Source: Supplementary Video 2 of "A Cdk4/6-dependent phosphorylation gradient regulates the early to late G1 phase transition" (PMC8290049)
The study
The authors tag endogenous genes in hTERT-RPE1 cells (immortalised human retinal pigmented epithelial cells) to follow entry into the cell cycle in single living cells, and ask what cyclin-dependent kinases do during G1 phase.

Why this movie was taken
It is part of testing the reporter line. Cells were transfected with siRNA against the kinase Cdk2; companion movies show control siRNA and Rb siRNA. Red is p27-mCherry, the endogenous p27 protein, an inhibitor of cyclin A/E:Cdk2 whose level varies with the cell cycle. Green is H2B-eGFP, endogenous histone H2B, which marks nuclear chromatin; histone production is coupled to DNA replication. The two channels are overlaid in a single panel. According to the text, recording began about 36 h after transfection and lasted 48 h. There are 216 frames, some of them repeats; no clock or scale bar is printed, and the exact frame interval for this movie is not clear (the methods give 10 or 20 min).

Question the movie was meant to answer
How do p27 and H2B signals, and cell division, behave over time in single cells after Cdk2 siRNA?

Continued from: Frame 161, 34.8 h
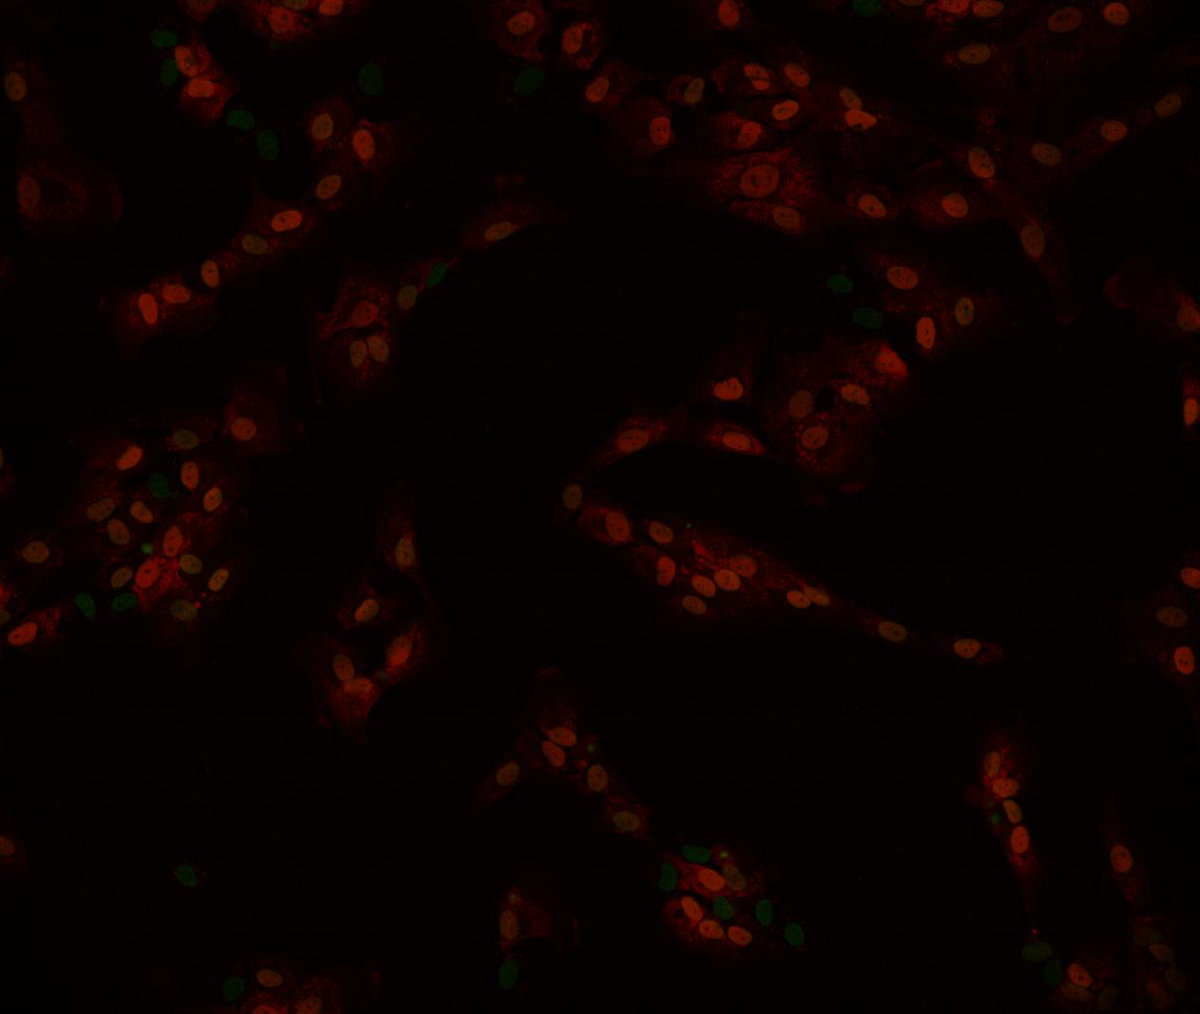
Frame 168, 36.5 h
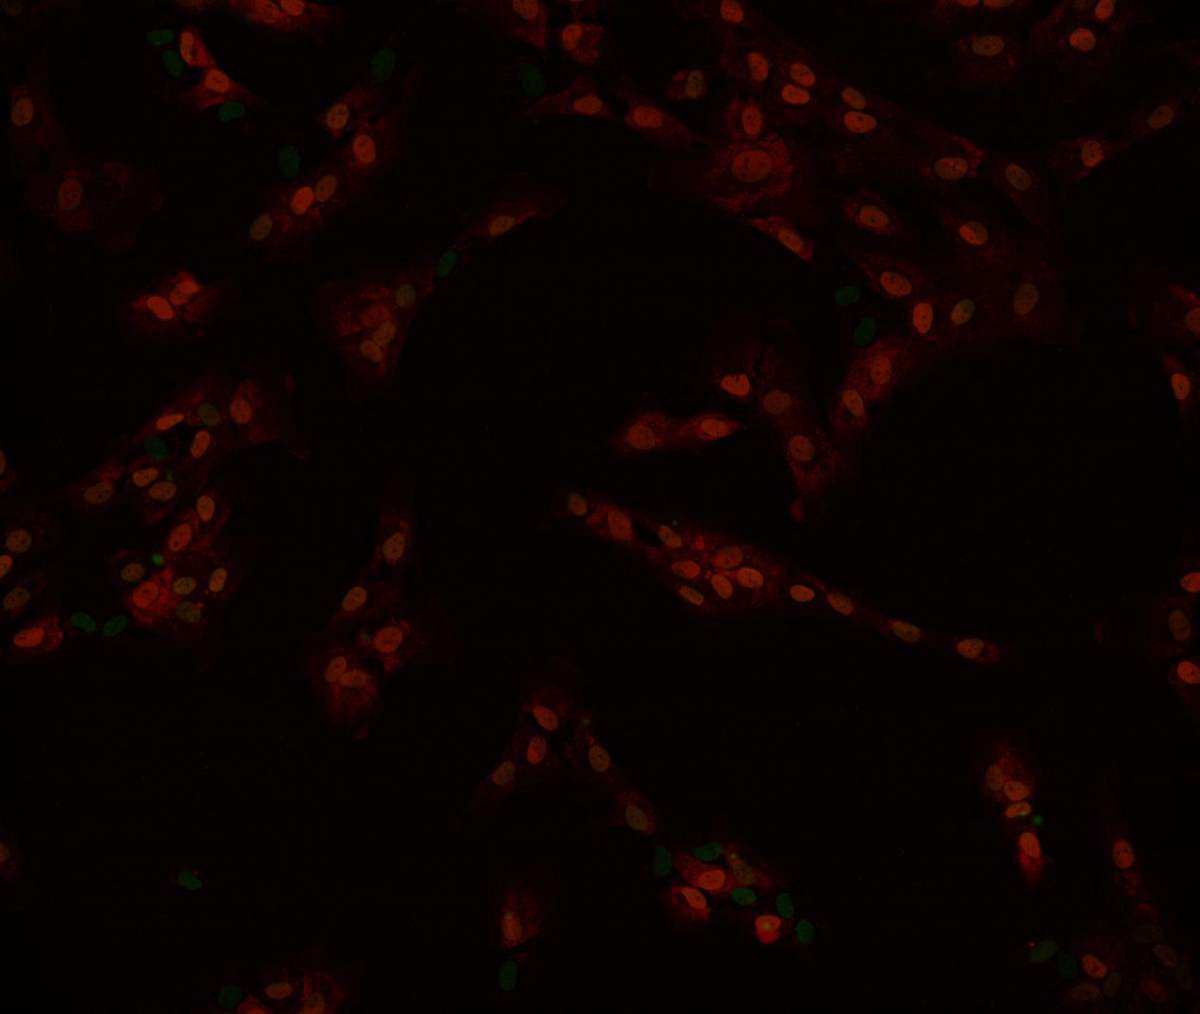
The p27-positive cells keep their non-dividing, motile state and mainly remodel their contacts, but one more of them appears to be dying; I see no convincing division or p27 clearance. The compact cell in the central arc has spread again and shows an elongated, p27-rich nucleus, so its earlier contraction was reversible and early apoptosis is now unlikely. The arc itself comes apart, with two cells at its left end shortening and drawing together.

In the upper-left file, a fast break between 36.2 and 36.5 h leaves a compact group behind, probably because tension exceeded adhesion and the cells recoiled. At the upper edge of the left cluster, one nucleus gradually narrows to a bar as its cell stretches. It keeps p27, so deformation explains it better than a metaphase plate.

A p27-rich cell at the edge of the lower-centre cluster collapses after about 36.0 h into a dense p27 body beside an intact nucleus, and by 36.5 h its H2B is drawn into a bright core. Chromatin condensation without a plate favours apoptosis over simple retraction. In the short file near the right margin, a bright H2B body is visible outside the nuclei; if this is the remnant that dimmed earlier, it was not digested.

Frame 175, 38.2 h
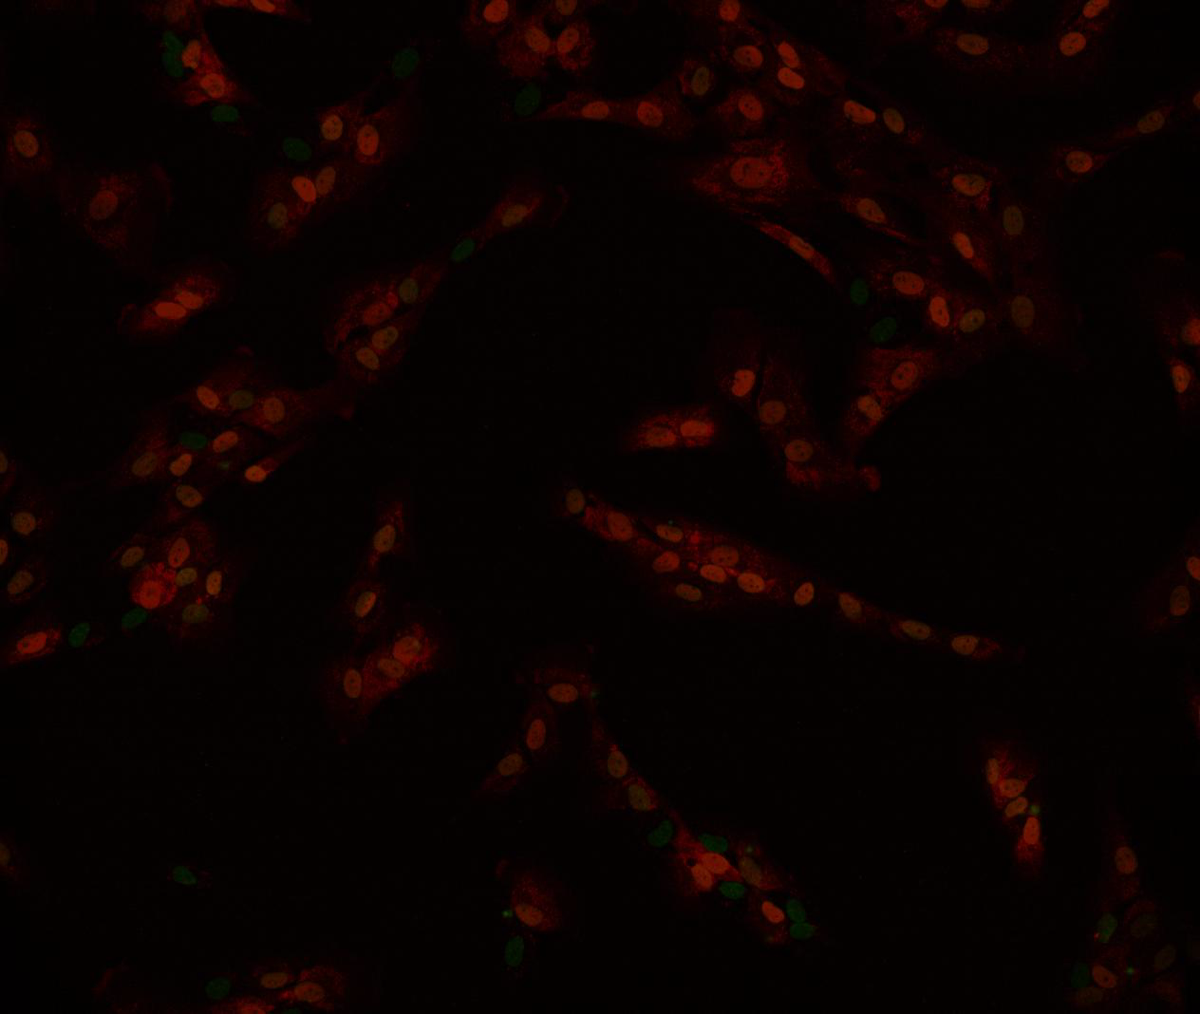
The p27-positive cells remain motile and undivided, and a few of them die. In the lower-centre cluster, the collapsed p27-rich body fades to haze by about 36.7 h and then to small fragments, leaving one intact nucleus where two had been; this was a death, with the surviving neighbour in place. In the lower-right corner, a p27-rich body with bright H2B lumps flares at about 36.7-37.2 h and then shrinks to a single small H2B speck, again fitting apoptotic condensation. At the upper edge of the left cluster, by contrast, the bar-shaped nucleus rounds up gradually with p27 intact, supporting mechanical deformation rather than mitosis.

Within the left cluster, one p27-rich cell leaves the lower group from about 37.2 h and crosses toward the open edge, its nucleus narrow and its body drawn out along its path. A neighbour above it extends a broad process toward the next file, probably exploring for adhesion. High p27 clearly does not prevent this movement.

The small H2B body in the left cluster is lost from view between 37.4 and 37.7 h, by clearance, detachment or leaving focus. I see no clear mitosis or p27 clearance.

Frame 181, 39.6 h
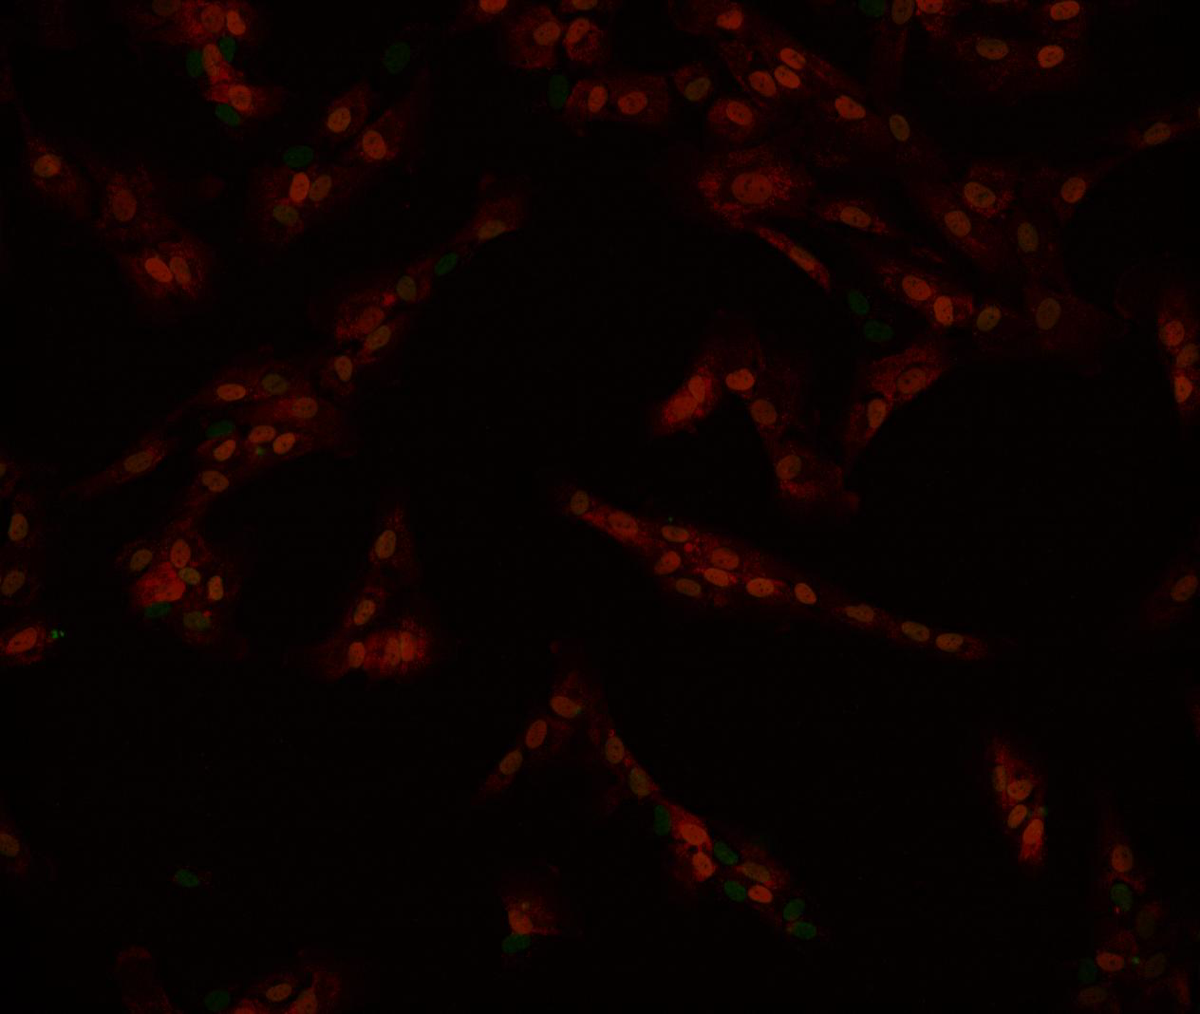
Cell death now appears to reach a cell with no visible p27, while the p27-positive cells stay motile and undivided. Beside the p27-rich cell at the left margin, an H2B-only nucleus is intact at 39.1 h, shrinks to a compact spot by 39.4 h and becomes a few small, bright H2B specks by 39.6 h. Such fast condensation and break-up fits apoptotic chromatin fragmentation better than mitosis, because the specks form neither a plate nor two matched daughter masses, though a misaligned mitosis is not excluded. If so, death here is not confined to p27-rich cells.

The p27-rich cell that left the lower part of the left cluster docks against the upper group by 38.4 h, and its narrow nucleus rounds up as its drawn-out body shortens. It changed neighbours rather than escaping. Another cluster member stretches outward into open space, and the compact pair near the centre reconnects with the adjacent arc. I see no p27 clearance, so entry into S phase remains untested.

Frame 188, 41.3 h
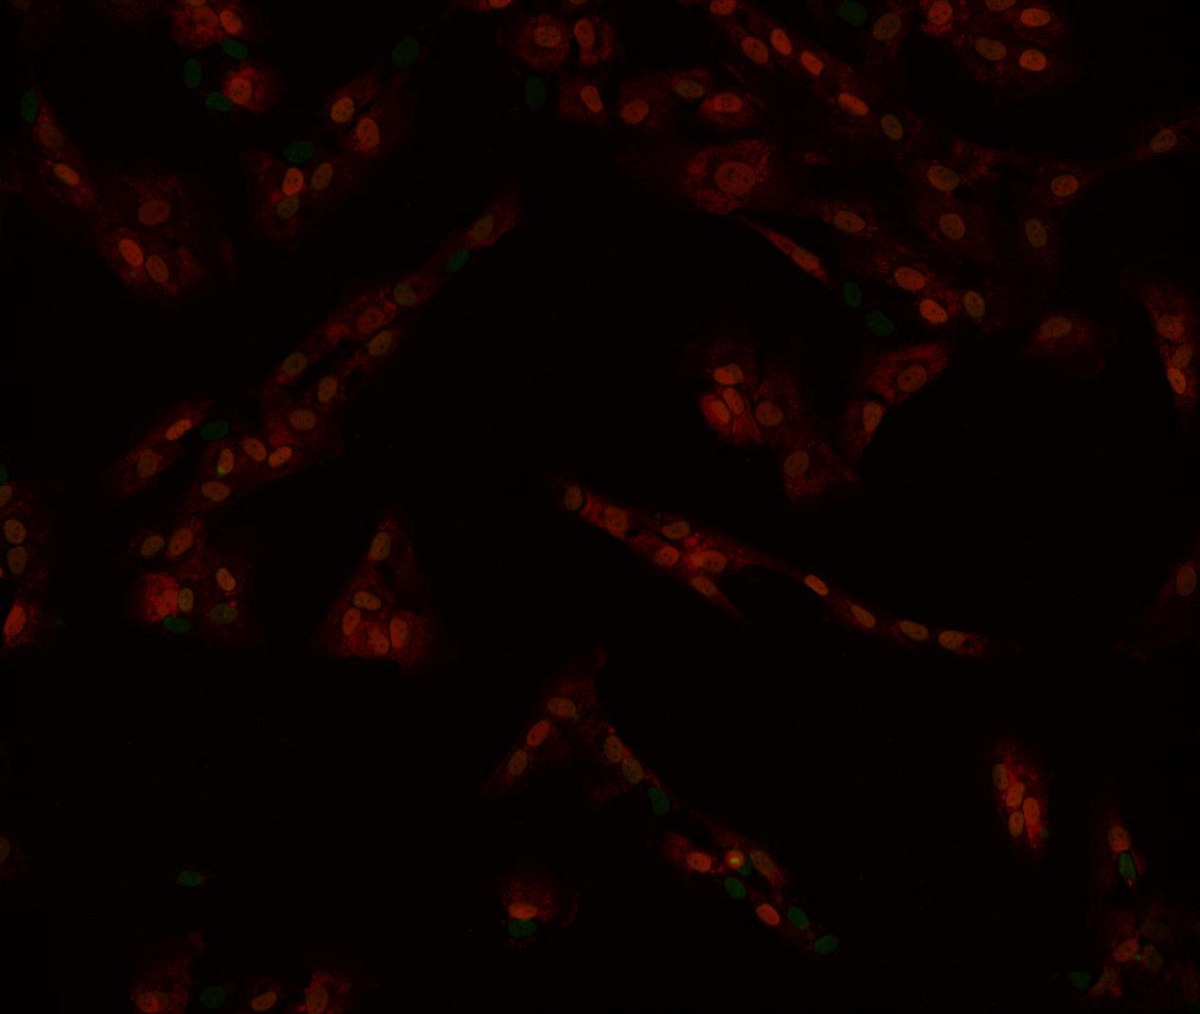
The p27-positive population keeps losing cells to death while the survivors change contacts under tension. In the lower-centre cluster, one of two neighbouring p27-rich cells tightens by 40.8 h. By 41.0-41.3 h its place holds a small body bright in both p27 and H2B. The small size and lack of a plate or daughters favour apoptotic condensation over mitosis, though it is too recent to be sure. The cluster also parts from the H2B-only cell above it, leaving only a thin strand.

At the left margin, the H2B specks merge into one bright dot by 40.3 h, which dims sharply by 40.6 h without producing daughters, supporting death of that H2B-only cell.

The central file narrows abruptly between 41.0 and 41.3 h to a thin bridge, and its left group bunches up, probably because adhesions gave way under contractile pull. The compact pair in the arc above spreads by 40.1 h to show separate p27-rich nuclei; with no chromatin condensation beforehand, this is relaxation, not division. I still see no clear mitosis or p27 clearance.

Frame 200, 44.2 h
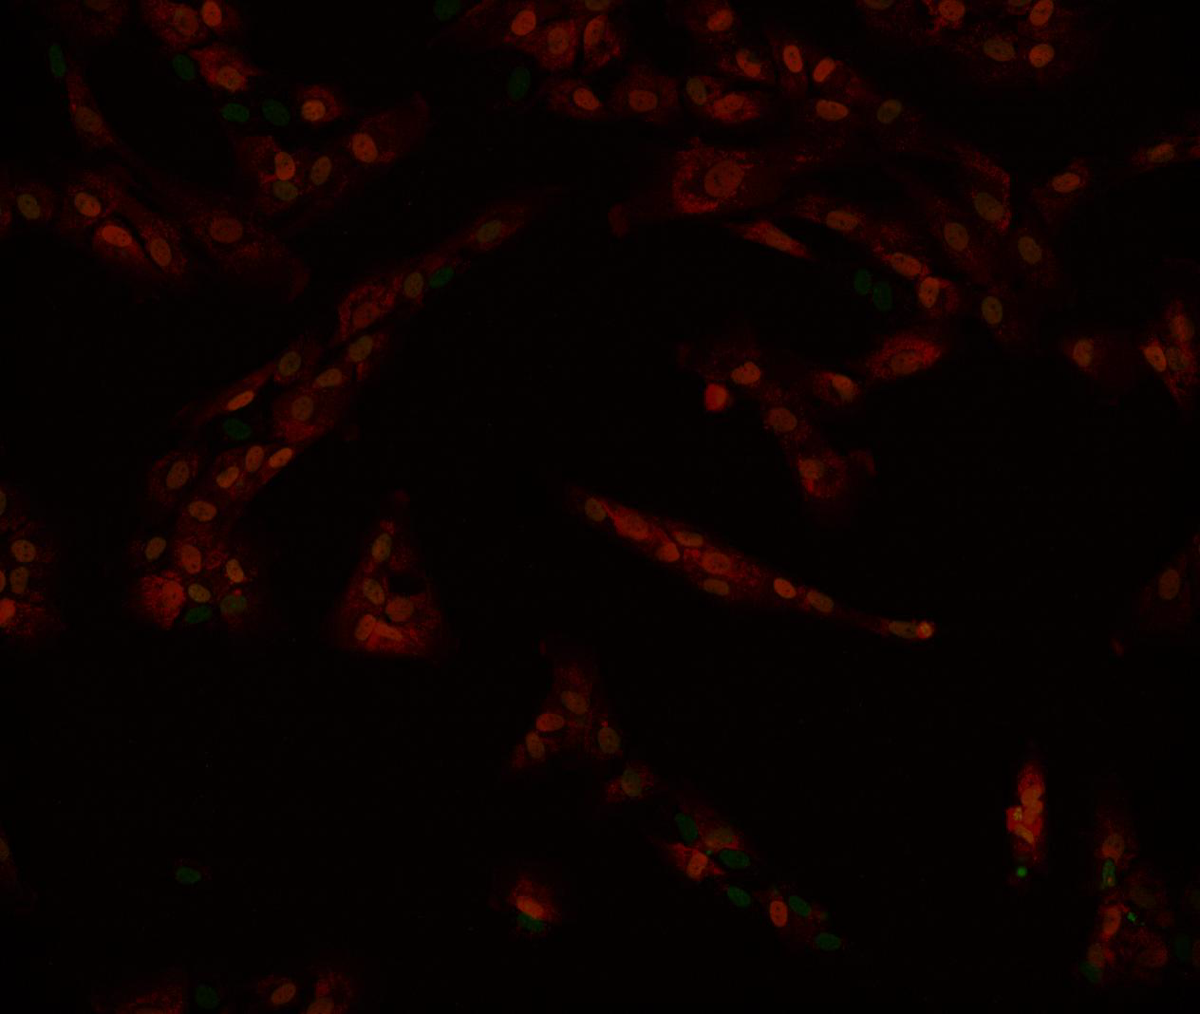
Three p27-rich sites collapse almost together at about 44.2 h, while the other survivors stay p27-positive and undivided. At the central file's right tip, the end cell rounds into a small dense body speckled with bright H2B beside the next intact nucleus. In the short file near the right margin, one cell contracts to a p27-bright body with condensing H2B as the whole file narrows. In the arc, the compact pair becomes a single dense p27 body. No plate or daughters form, so apoptosis fits better than mitosis, most clearly at the first two sites; the arc body could still be a retracted cell, since earlier compactions reversed.

In the lower-centre cluster, the body bright in both reporters fades without yielding daughters, supporting an earlier death there.

In the left file, a gap opens by 41.8 h and closes by 42.7 h, and a detached pair rejoins by 43.2 h, one p27-rich nucleus stretching along the file. The central file's thin bridge had thickened by 41.8 h, so adhesion was not lost there as I suggested. In the upper left, an H2B-only cell leaves its p27-bearing neighbours and settles beside another, so that pair arose by migration rather than mitosis. I see no clear division or p27 clearance.

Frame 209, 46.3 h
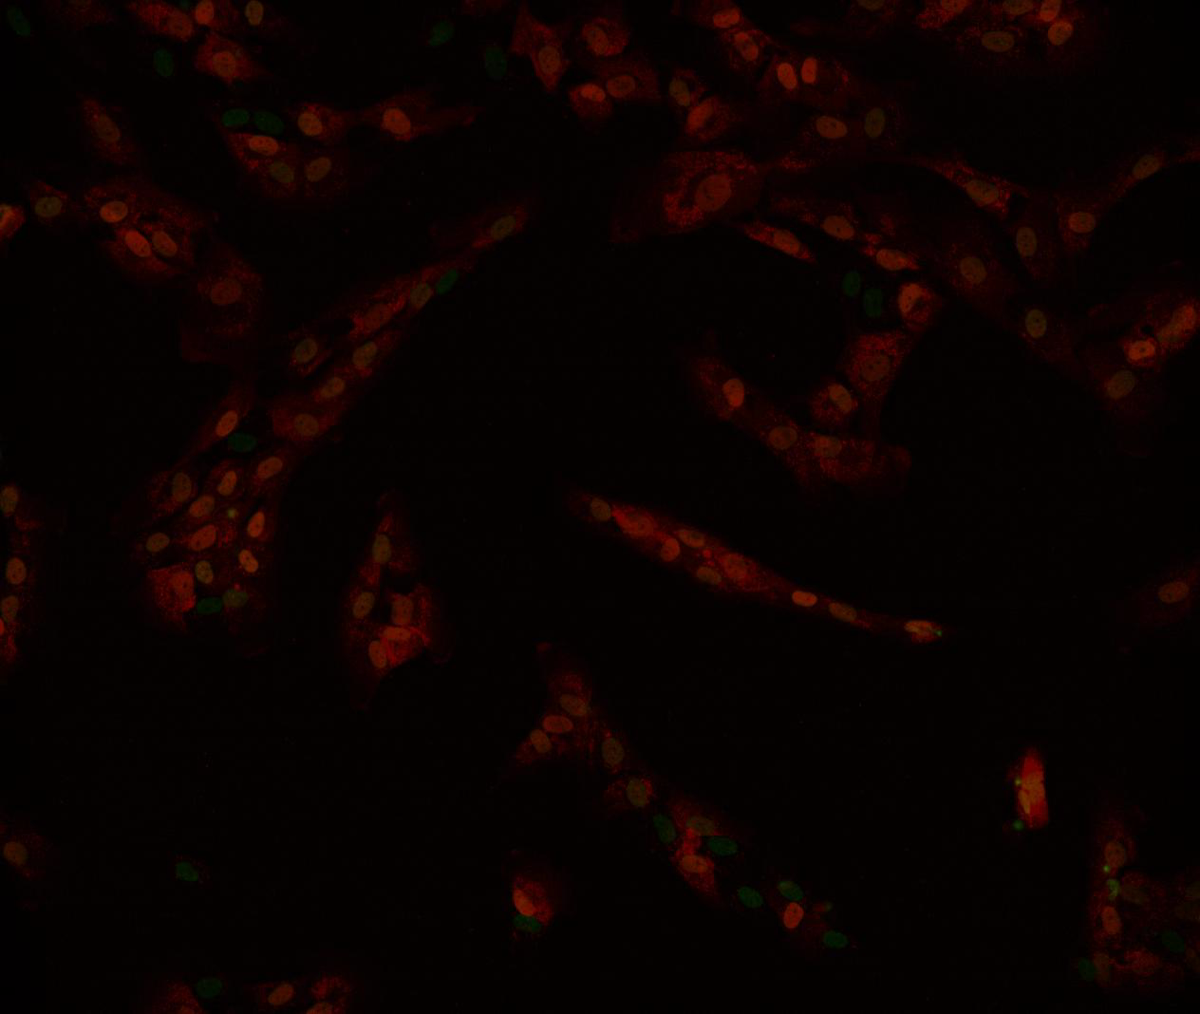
The collapses at 44.2 h prove to be deaths, while the surviving cells stay p27-positive and undivided; I see no mitosis or convincing p27 clearance. At the central file's tip, the end cell's p27 drains away by about 44.9 h and its H2B tightens into a few bright fragments that shrink to a speck by 46.3 h, next to the intact nucleus of its neighbour. In the short file beside the lower-right cluster, the contracted cell likewise leaves only a bright H2B body on the file's side by 45.1 h. In the arc, the dense p27 body spreads briefly, breaks into lumps at about 44.9-45.1 h and is gone by 45.6 h, leaving only the neighbour's nucleus, so death, perhaps with uptake by that neighbour, is more likely than respreading. Chromatin condensation and fragmentation fit apoptosis, but nothing here reports its cause.

The arc's lower cell turns its broad front from downward to sideways, probably steered by shifting actin protrusion. Near the right margin, one cell spreads into open space from about 44.9 h and meets a process from the next chain. Its nuclear p27 dims quickly as it flattens, which suggests thinning rather than proteolysis.

